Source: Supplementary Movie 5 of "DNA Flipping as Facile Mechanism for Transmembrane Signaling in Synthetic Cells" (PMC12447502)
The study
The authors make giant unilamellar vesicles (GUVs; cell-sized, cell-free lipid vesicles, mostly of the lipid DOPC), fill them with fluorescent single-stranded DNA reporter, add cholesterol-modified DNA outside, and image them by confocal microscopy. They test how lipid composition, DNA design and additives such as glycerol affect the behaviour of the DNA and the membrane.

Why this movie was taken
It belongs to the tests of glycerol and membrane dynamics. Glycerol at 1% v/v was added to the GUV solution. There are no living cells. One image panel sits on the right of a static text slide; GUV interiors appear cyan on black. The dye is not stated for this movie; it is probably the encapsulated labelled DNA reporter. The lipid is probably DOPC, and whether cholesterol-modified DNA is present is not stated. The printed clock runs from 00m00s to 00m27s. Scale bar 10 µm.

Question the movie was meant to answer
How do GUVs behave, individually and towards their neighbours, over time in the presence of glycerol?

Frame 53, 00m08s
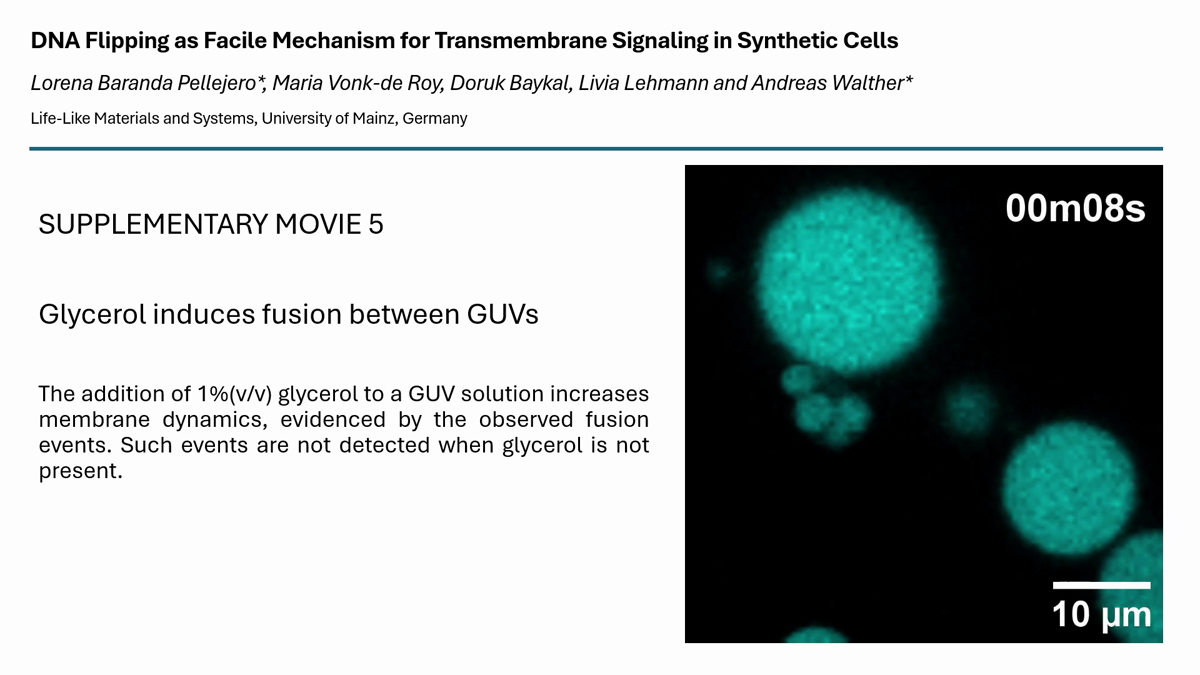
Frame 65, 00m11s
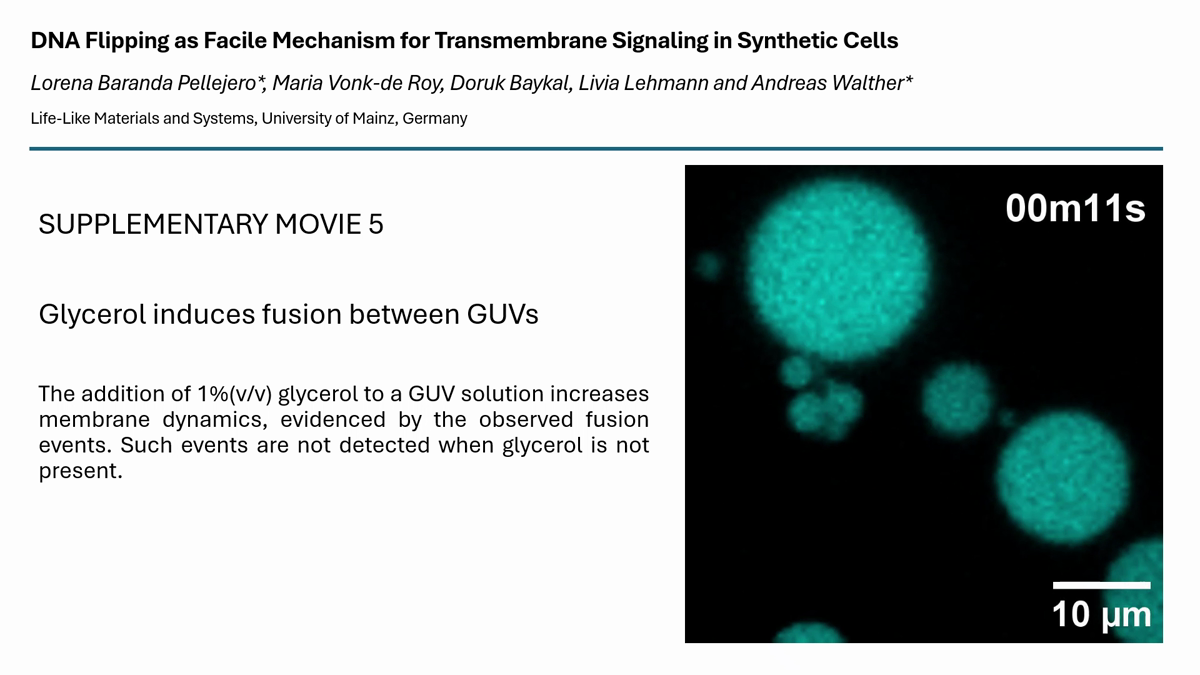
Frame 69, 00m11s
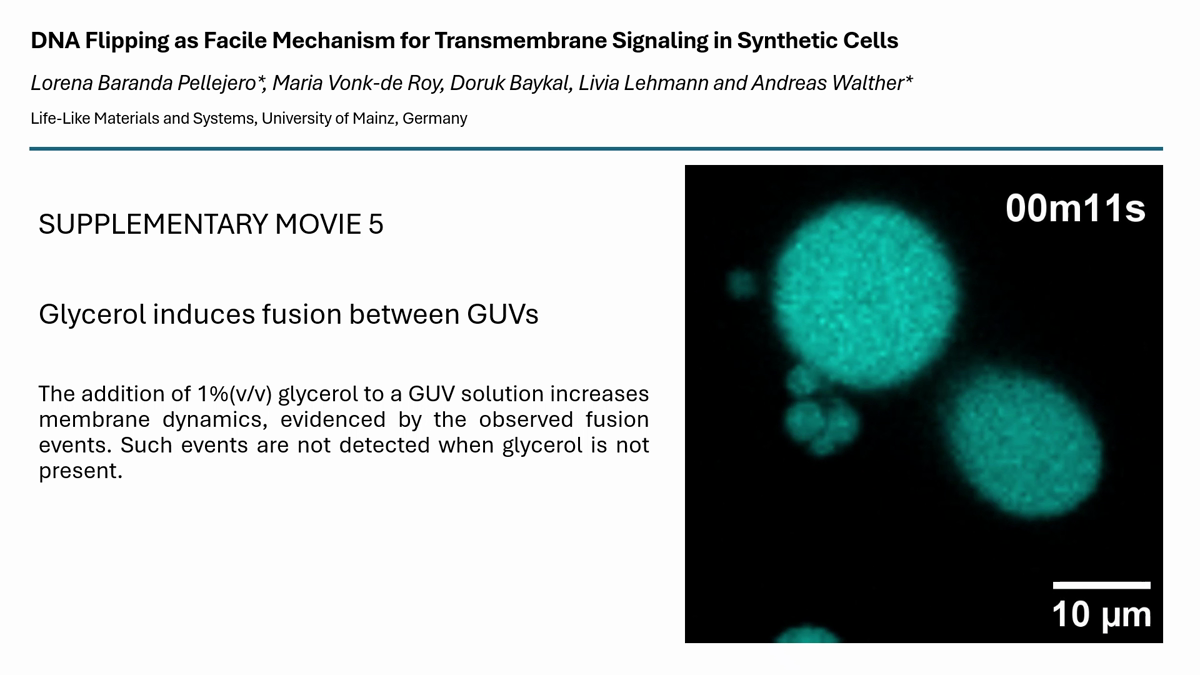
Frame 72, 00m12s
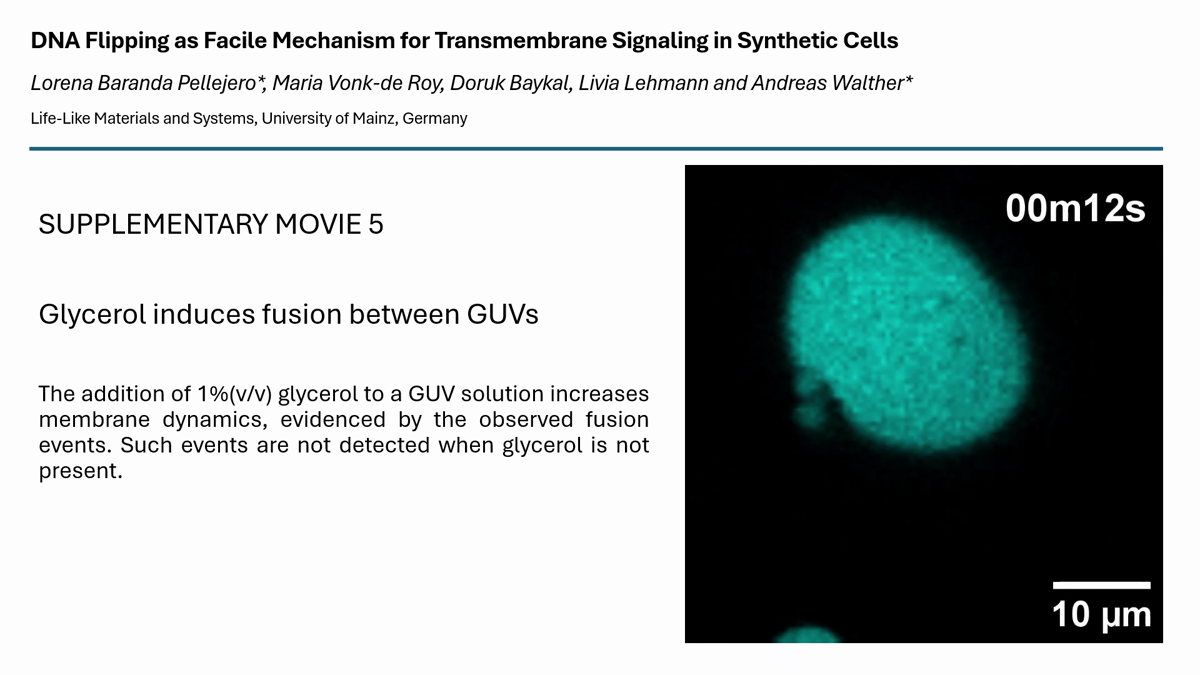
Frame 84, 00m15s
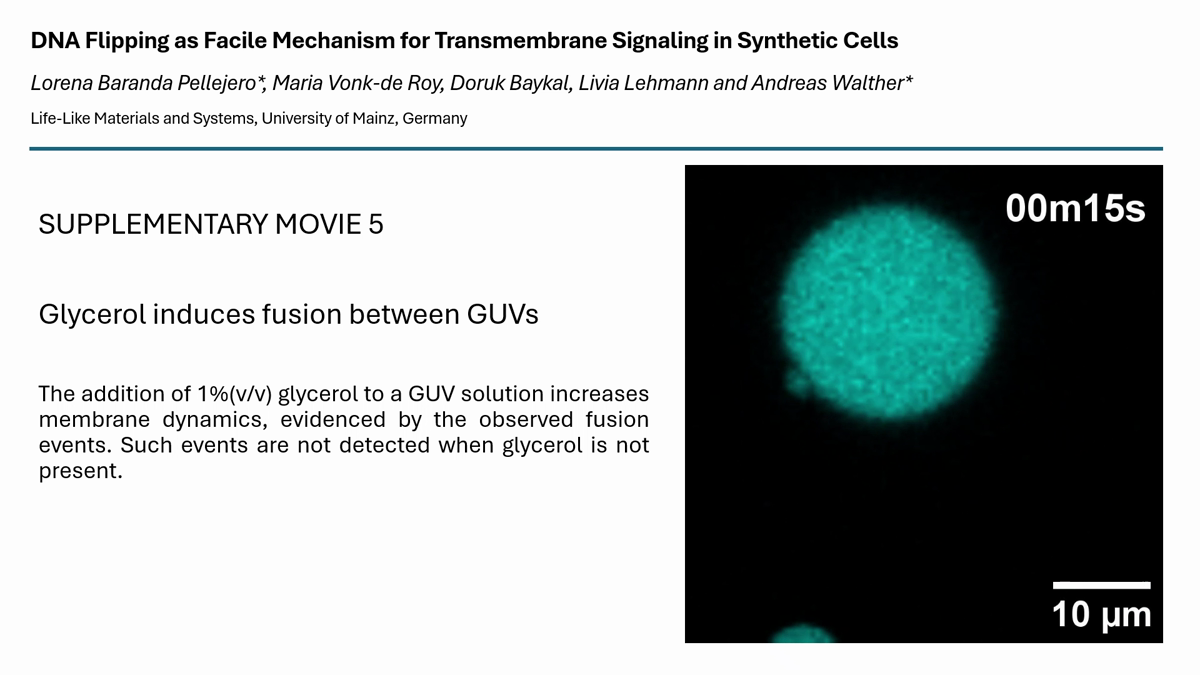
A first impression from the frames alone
Both partners of the second fusion converge several micrometres in the interval of the first fusion. Seen: between frames 65 and 69 the largest vesicle shifts about 4 µm toward the fusion site. By eye, the oval's centre lies roughly 3 µm nearer the largest than the volume-weighted centre of the lone and 13 µm vesicles would place it. The small far-side vesicle shifts about as far as the largest, the small cluster moves only about 1 to 2 µm, and the vesicle at the bottom edge stays put. Known: a stage shift or uniform flow would move everything alike, and short-range membrane forces do not act across micrometres. Inference: something local drew the vesicles together. It could be flow from the first merger, slack or contractile lipid tethers without dye, an undyed vesicle bridging the gap, or local convection from glycerol mixing. If tethers or undyed vesicles link these compartments, fusion follows existing connections and not chance encounters.

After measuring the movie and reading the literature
Vesicles jump together before fusing in sequence
In the one event filmed, a large artificial vesicle jumps nearly 4 micrometres towards neighbours that merge in the same sub-second step and then fuses with them; whether a hidden membrane link or the flow made by the merger pulled it is untested.

First, what could not be tested. The cause needs a membrane dye, tracer beads and faster imaging, none of which exists here. My near-wall flow model gave unphysical numbers and my automatic search for fusions in Movie 4 failed its positive control. There is one event, in one of five movies.

In that event the observation holds. The file repeats each source image, so all happens in two steps of about 0.85 s. In the first, the 18 um vesicle jumps 3.6 um towards the merging group, about six times its largest earlier step and against its drift, while staying round. The small vesicle beyond it jumps 3.85 um, the cluster about 1.5 um downward, and the bottom vesicle about 0.4 um. The oval product lies 3.5 um nearer the largest vesicle than the two vesicles named by the first reader would place it. Opposite motions exclude a stage shift or splice.

The first reader missed a vesicle of about 12 um at the lower-right edge that vanishes in the same step. It most likely merged or burst. Final size favours inclusion, oval size does not, and intensities disagree.

A local mutual attraction is the best reading. Two things favour it. The product lies within 0.5 um of the earlier volume centre of three vesicles. And in a free-space model, merger flow alone moves the largest vesicle 1.0 um, or 2.55 um with the edge vesicle included, and under-predicts the far-side vesicle. A membrane link would supply the rest with modest force. Several results go the other way. The centre agreement fails by 5.6 um if the edge vesicle joined. No link is visible. The constant spacing before the event is weak evidence, because the bottom vesicle drifts in a similar direction. In Movie 2 one burst moved two tracked neighbours by 0.3-0.4 um, but a touching one by about 1 um by eye. I put a contributing link at about 40% and flow alone at 35%.

The paper uses the movie only to say that glycerol permits fusion; Figures 2 and 5 concern DNA flipping. The closest other paper I opened, PMC10179211, counts fusion products and, in the passages read, does not follow partners approaching. Nanotube-linked vesicles are known from papers whose abstracts I saw. What is left as new is a single measured approach during a neighbouring fusion: real, modest in reach, and of unresolved cause.

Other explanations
1. Flow from the contracting merger alone (35%). For: right direction; with the edge vesicle it gives 2.55 of 3.6 um in free space; a touching neighbour in Movie 2 moved about 1 um on a burst. Against: far-side motion is under-predicted (1.4 against 3.85 um); the cluster should go 3 um inward but goes 1.5 um downward, although L may push it.

2. Already-open or out-of-plane neck between L and the oval at frame 69 (15%, overlaps with the link reading). For: the oval's upper-left end is blurred and the gap falls only to 21 grey levels. Against: halo and motion blur can give that.

3. External local convection such as glycerol mixing (10%). For: slow shared drift exists before and after, including the bottom vesicle. Against: a converging jet lasting one interval at the merger site would be a coincidence.

4. Stage shift, splice or focus jump (<3%). Against: opposite motions, and the bottom vesicle moves only about 0.4 um.

5. Scan distortion. It may skew the oval, but not displace a round L by 3.6 um.

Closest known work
Nearest paper opened besides the source: PMC10179211 (selected passages). Same: GUV aggregation, hemifusion and fusion products, vesicles settling on the floor. Different: the passages read have no time-resolved approach of partners.
PMC12447502 (source, opened): same movie, glycerol fusion reported, convergence not mentioned in what I read.
PMC3211838 (not opened): vesicles joined by a lipid nanotube, made with a micropipette. Same mechanism class; no spontaneous fusion in the abstract.
PMC7441142 (not opened): interconnected vesicles made inside a GUV by Ca2+ injection. Different system.
PMC12473096 (not opened): tethered intermediates in liposome-to-GUV fusion. Different lipids and trigger.
Left as new: one measured event in which the next fusion partner jumps 3.6 um during the preceding merger. Not found in ten searches of titles and abstracts.

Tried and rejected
Near-wall hydrodynamics: most runs gave unphysical displacements (hundreds of um), because the point-image approximation fails for large spheres near glass; discarded, including the plausible-looking run. Automatic fusion search: failed its positive control. Volume closure for the edge vesicle: final radius 106.4 px against 106.9 with and 101.0 without it, for; the oval's volume fits M+lone only, against; one optical section cannot give true radii. Intensity mixing: oval core about 133 fits inclusion (133), final core 169 fits exclusion (170); inconclusive, and brightness rises with vesicle size. Visible tether in the L-lone gap: none. The first segmentation cropped the panel and was replaced.

